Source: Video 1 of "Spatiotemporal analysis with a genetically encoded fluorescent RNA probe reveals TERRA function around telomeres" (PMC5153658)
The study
The authors built a genetically encoded fluorescent probe for TERRA, a long non-coding RNA transcribed from telomeres that carries UUAGGG repeats. They use it to study endogenous TERRA, telomeres and the protein hnRNPA1 in living human osteosarcoma U2OS cells.

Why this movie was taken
It is the raw live-cell recording of the TERRA probe channel. The cell expresses the probe and iRFP-TRF1, a telomere marker that is shown in a separate movie and not here. The probe is a mutated Pumilio RNA-binding domain placed between two halves of EGFP, with nuclear localization signals. It is designed to fluoresce when two probes bind next to each other on the repeats and the EGFP halves from the two probes rejoin. Green is this EGFP signal. There is a single panel, with no treatment mentioned. Inclined laser illumination (488 nm line for EGFP), 100× objective, sCMOS camera, 100 ms per frame, 70 frames. No clock is printed. Scale bar 4 µm.

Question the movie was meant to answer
What does the probe signal look like in the nucleus of a living cell, where is it, and does it move or change over time?

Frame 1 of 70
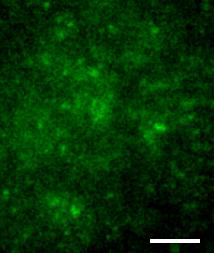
TERRA is made when RNA polymerase II transcribes from subtelomeric promoters out toward the chromosome end, giving RNAs whose tails repeat UUAGGG many times. Some TERRA stays at telomeres, where it can pair with the DNA or bind proteins such as hnRNPA1, and some is released into the nucleoplasm. U2OS cells maintain telomeres by recombination rather than telomerase, and such cells are known to be rich in TERRA. Here each repeat tract can seat neighbouring Pumilio probes, so their EGFP halves rejoin and one RNA can carry several fluorophores. Rejoined EGFP is essentially irreversible, so over these 7 seconds the probe can report where tagged RNA goes, but hardly its synthesis.

At the start, the probe is unevenly distributed: a few compact, submicrometre-to-micrometre foci, some paired or clustered, stand above a dim haze. The study reads small particles as individual TERRA molecules; wider foci may hold several. It attributes part of the haze to out-of-focus fluorescence; mobile TERRA or probe rejoined without RNA may add to it. The nuclear edge is unclear here, but the dim lower-right area is at least partly nuclear, because the companion TRF1 recording of this cell places telomeres in its inner part. From this channel alone, no focus can be called telomeric. The coming frames test whether foci stay tethered or roam.

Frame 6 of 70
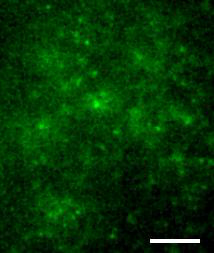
The nucleus seems to hold TERRA in two dynamic states: particles that roam, and particles or regions that keep their place. Over half a second roughly six in ten compact foci outside the brighter patches have no counterpart within 0.25 µm in the next 100 ms frame, as expected if small RNA-protein particles diffuse and pass in and out of focus. TERRA particles tracked in other live-cell work average about 0.1-0.15 µm²/s (PMC6152429), or 0.2-0.25 µm per frame. A minority already stay put: one at the left recurs at frames 1, 3, 5 and 6 within about 0.1 µm. The brightest starting focus, right of the central patch, dims and blurs within 0.2 s, yet a small spot remains in the same place through frame 6.

The central patch keeps its place while its contents change. It is mostly diffuse until frame 4, apart from a spot at its lower end at frame 2, then holds a compact bright focus and a dimmer companion through frames 5 and 6. This is probably tagged TERRA arriving and briefly held, perhaps on chromatin. New transcription cannot explain it, since EGFP needs minutes to mature. EGFP blinking or axial movement could contribute.

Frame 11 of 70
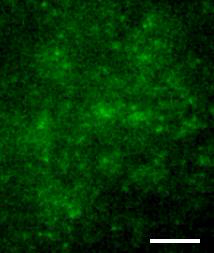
Confinement now stands out as a lasting behaviour of small, isolated TERRA particles. To the right of the central patches, one sharp focus can be followed in every frame and wanders only about 0.1-0.2 µm in half a second; another near the top shifts about 0.3-0.45 µm, and the left one persists within about 0.25 µm, though faint at frames 9-10. Free particles at the diffusion rates cited above would typically move about half a micrometre in that time, so the tightest of these are probably bound to chromatin or to a large slow complex. In the companion TRF1 recording of this cell, the left focus lies about 0.35 µm from a telomere, whereas the right one is nearly 1 µm from the nearest, so a confined focus need not be telomeric.

The central patch keeps its probe but not its arrangement. Its focus stays compact through frame 7, loosens, shows two spots at frame 10, then blurs by frame 11, its centre now about 0.7 µm from where it was at frame 7. The neighbouring patch fades, then condenses again by frame 10. The steady focus argues against whole-cell drift. Loosely held RNAs exchanging or rearranging would explain this, as could axial movement.

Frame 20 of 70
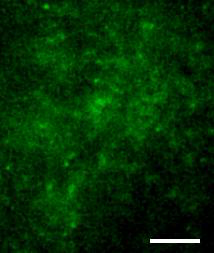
The contrast between tethered and loosely held TERRA is now sharper. The isolated focus right of the central patches remains within about 0.15 µm of its place for another 0.9 s, though dimmer at the end. One near the top edge is similarly steady, another farther along toward the right recurs at one place from frame 12, and the left focus recurs beside its telomere. Such confinement, far tighter than free RNA-protein particles would show, fits binding to chromatin; marked telomeres in the companion TRF1 recording move about this little.

The central patch instead keeps reorganising its TERRA. Its probe spreads, forms a loop about 2 µm long at frame 15, then condenses and stays the brightest object in the field from frame 16 to 19, as one focus or two touching ones, before losing about half its brightness by frame 20, while the neighbouring patch loosens into haze. The single-frame loop may be several RNAs, or one moving during exposure. Such a loss within 0.1 s suggests RNAs separating or leaving the focal plane, since bleaching would probably be more gradual. Other foci in the same field persist, which argues against a focus shift of the whole nucleus.

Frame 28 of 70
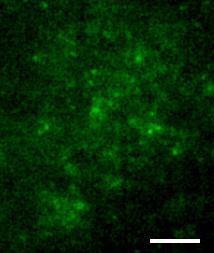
The tethered TERRA sites keep their places, and probe-bearing RNA gathers around one of them. The isolated focus right of the central patches stays within about 0.2 µm of the same spot and nearly vanishes at frame 25, then is bright again at frame 26. Its dimming was therefore neither permanent bleaching nor lasting departure; blinking or small axial motion could explain it. By frames 27-28 a second focus sits steadily about 0.7 µm away, and a third appears farther off in frame 28, suggesting nearby binding sites or a shared chromatin neighbourhood.

Another focus, closer to the dark lower-right region, appears at frame 21 and remains within about 0.3 µm through frame 28, though faint at times. It lies about 0.3 µm from a TRF1-marked telomere in the companion recording, so it is a good candidate for TERRA docking at or beside a telomere; a bound particle entering focus is also possible. The left telomere-adjacent focus is brightest at frames 22-23 and also stays.

Looser sites keep rearranging. The lower-left patch holds a compact focus at frames 21-25 that then spreads into haze, while the central patch passes from two spots through an arc back to a compact focus.

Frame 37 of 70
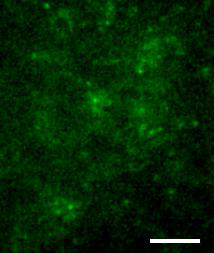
Tethered TERRA sites hold while mobile probe-bearing RNA comes and goes around them. The two foci right of the central patch keep their roughly 0.7 µm spacing and stay within about 0.2 µm of their places, which suggests two sites on one chromatin neighbourhood or complex. A new focus on the side of the central patch moves about 0.6 µm toward them between frames 29 and 34, then fades in place, perhaps an RNA being caught among the same sites, though successive particles could give the same impression. Haze thickens around the pair by frames 31-33, and a diffuse patch lies above them at frame 35.

The lower-left patch has an anchor too: from frame 29 one focus in it stays within about 0.1 µm. The central patch reshuffles its TERRA, but largely between two places about 0.8 µm apart.

Other particles show a range of dwell times. One toward the upper left is almost motionless throughout. Another, just above the central patch, holds its place from frame 31 to 37, bright at first and dimmer after. The telomere-adjacent focus near the dark lower-right region is lost after frame 35, about 1.5 s after it appeared, and one farther right is bright only at frames 33-36, as expected for brief docking or axial passage.

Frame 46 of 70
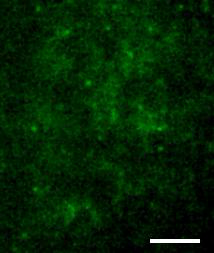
Tethered TERRA sites outlast the loosely held clusters. The small focus above the central patch stays within about 0.2 µm of its place through frame 46, and after nearly vanishing at frame 40 it is bright again from 41 to 43. Its earlier fading was therefore not loss of the RNA; blinking or slight axial motion explains it better. A focus at the left, clear from about frame 41, is equally confined and lies within 0.5 µm of a telomere in the companion TRF1 recording.

To the right of the central patch, both members of the pair are resolved at frames 39-40, but from frame 41 only one persists, so after 1.4 s the partner probably detached, bleached or left focus. I therefore hold the idea of two linked sites less firmly.

The central patch brightens at frames 40-41 into compact foci at the same two places it used before, then spreads into haze over 2-3 µm by 46. The lower-left anchor keeps its place and flares at frame 45, then is nearly lost as the patch opens into an arc at 46. Weak, multivalent contacts, perhaps through proteins such as hnRNPA1, could let RNAs spread from preferred sites, but one frame of blinking or defocus would look alike.

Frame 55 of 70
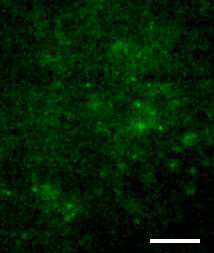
Tethered sites keep holding TERRA while the loose clusters gather it again. The focus right of the central patches and the one just above the central patch stay within about 0.2 µm of their places, despite flickering. Another, at the upper-left margin of the right-hand patch, is nearly as confined, so a bound RNA can sit beside one that keeps reshuffling.

The lower-left anchor is back in its old place by frame 47 and stays within about 0.1 µm, so the arc did not mark its departure. A second focus at that patch's left margin also holds still and coincides, within about 0.1 µm, with a dim telomere in the companion TRF1 recording, the clearest candidate for telomeric TERRA so far. The right-hand patch passes through haze and an arc, then gathers a compact focus at its lower side at frames 53-55, and the central haze condenses near its left side at 49 and 52. Reassembly in nearly the same places suggests local retention.

The left focus is lost by about 52, while at frames 49-53 a focus reoccupies the upper-left site seen at frames 29-37, through rebinding or recovery from a dark or defocused state. Near the dark lower-right region, a mobile cluster arrives at 49 and several broad blobs appear at 55, probably particles slightly out of focus.

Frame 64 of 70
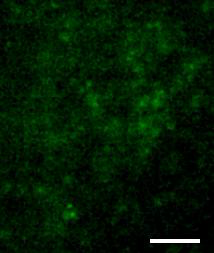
Several tethered TERRA sites now reach the end of their visible residence, while others hold. The focus at the upper-left margin of the right-hand patch flares at frame 57 and is lost by 59. The telomere-coincident focus beside the lower-left patch is bright until 59, then lost. A focus above the right-hand patch, fixed since frame 53, is last clear at 61. The isolated focus on the right stays within about 0.2 µm until 63 and is missing from that place at 64, after about six seconds. The small focus above the central patch is sharp until 60, then only faint. Unbinding, bleaching or axial motion could each explain these losses, and earlier recoveries mean the last may be blinking.

The lower-left cluster argues against a whole-nucleus focus shift: its long-held anchor remains, and from about 57 it has a partner roughly 0.7 µm away, the two barely moving from 61 to 64. They may be RNAs held at separate contacts. The right-hand patch keeps reshuffling, from haze to a focus to several spots, and an elongated cluster about 1 µm long gathers in the central patch at 61-64. The blobs near the dark lower-right region are mostly gone by 58-59, which fits passing particles better than lasting clusters.

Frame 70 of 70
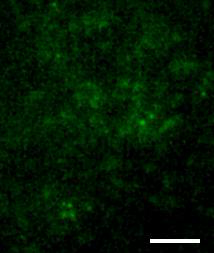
TERRA in the loose clusters keeps its anchor points to the end. The pair in the lower-left cluster holds its two places, a third focus joins within 1 µm at frame 67, and about four are resolved at 70: probably several RNAs share one chromatin region or complex, though blinking could reveal them in turn. In the right-hand patch the upper foci disperse by 66-67, while the lower one keeps returning to the same place within about 0.25-0.35 µm, apart from a blurred moment at 67. The central patch's cluster is compact at 67; at 68-69 a broader one, 1.5-2 µm across, lies about 1 µm away, so it may be a different group of RNAs.

Outside these, a focus at the top edge is almost motionless from 65, and another at the right margin holds its place from 68. The latter is over 2 µm from any telomere marked in the companion TRF1 recording, so if it is a newly docked RNA, it docked elsewhere.

Over seven seconds, the probe shows confined, loosely retained and mobile TERRA together. Only some confined sites lie beside telomeres, and this channel does not show what holds the others.

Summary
TERRA's UUAGGG repeats seat neighbouring Pumilio probes, whose rejoined EGFP halves mark the RNA. Because rejoining is nearly irreversible and EGFP matures over minutes, these seven seconds show where tagged RNA goes, not its synthesis. The probe shows three behaviours. Some particles stay confined: the focus right of the central patches keeps its place within about 0.2 µm from the start to 6.2 s, with dim intervals, as expected if bound to chromatin or another slow structure. Other signal is loosely retained: the central, right-hand and lower-left patches repeatedly spread and condense, for example around 1.5-1.9 s and 4-5 s. They do so around preferred places: one focus in the lower-left patch stays within about 0.2 µm from 2.8 s to the end. The rest changes too fast to follow between 100 ms frames, probably mobile RNA-protein particles. Several confined foci disappear between 5.8 and 6.3 s, while the lower-left anchor, joined by a partner from about 5.6 s, persists; about four foci are resolved there at 6.9 s. Average signal falls by about half, probably mainly through bleaching.

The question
The probe appears as compact foci and micrometre-scale patches above a dim haze, unevenly distributed (frames 1, 11). Its signal changes on a 100 ms scale: patches rearrange (frames 15-20, 40-46, 53-55), while some foci hardly move (frames 1-63 for the one on the right). Movement of individual RNAs is less certain, because blinking, bleaching and axial motion can also make foci appear or vanish. This channel alone does not place foci relative to telomeres. In the companion TRF1 recording of the same cell, the left foci and one near the dark lower-right region lie 0.3-0.5 µm from a telomere, and one beside the lower-left patch (frames 43-59) coincides with one. The focus on the right, the one above the central patch and the lower-left anchor are 1-2 µm away, so confinement is not confined to marked telomeres. The study's own reconstruction draws most spots, including the right-hand one, as freely diffusing by its fixed-cell limit, so confined here does not mean immobile. The nuclear edge is unclear, so nuclear confinement is not demonstrated. With no mutant-probe or RNase control, the channel alone cannot prove that each focus is TERRA.

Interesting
First, patches reform in nearly the same places (lower left in frames 1, 11, 37, 55 and 70), and the central one reuses two places about 0.8 µm apart (frames 26-42). They could be retention zones, perhaps protein-rich bodies; the companion TRF1 recording shows no telomere cluster filling them. Recurrence is clear; its cause is a guess. Imaging with PML and hnRNPA1, then depletion of hnRNPA1, would test it. A companion clip reconstructs a TERRA-hnRNPA1 overlap lasting only a fraction of a second, so that contact alone may be too brief to hold a patch.

Second, confined foci flicker and then recover (frames 25-26 and 40-41), and the upper-left site is lit again at frames 49-53 after going dark. This could be rebinding at one site, but fluorophore blinking or axial motion is at least as likely. Varying laser power, imaging several planes at once and adding a second, independent RNA tag would separate these; only rebinding should depend on RNA or binding partners.

Third, broad, rounded blobs appear near the dark lower-right region at frame 55 and are mostly gone by 58-59. Telomeres in the companion recording lie among some of them, so out-of-focus nuclear RNA particles are more likely than cytoplasmic autofluorescent organelles, though the outermost blobs remain uncertain. A nuclear-envelope marker, unlabelled cells and a non-binding probe would distinguish them.

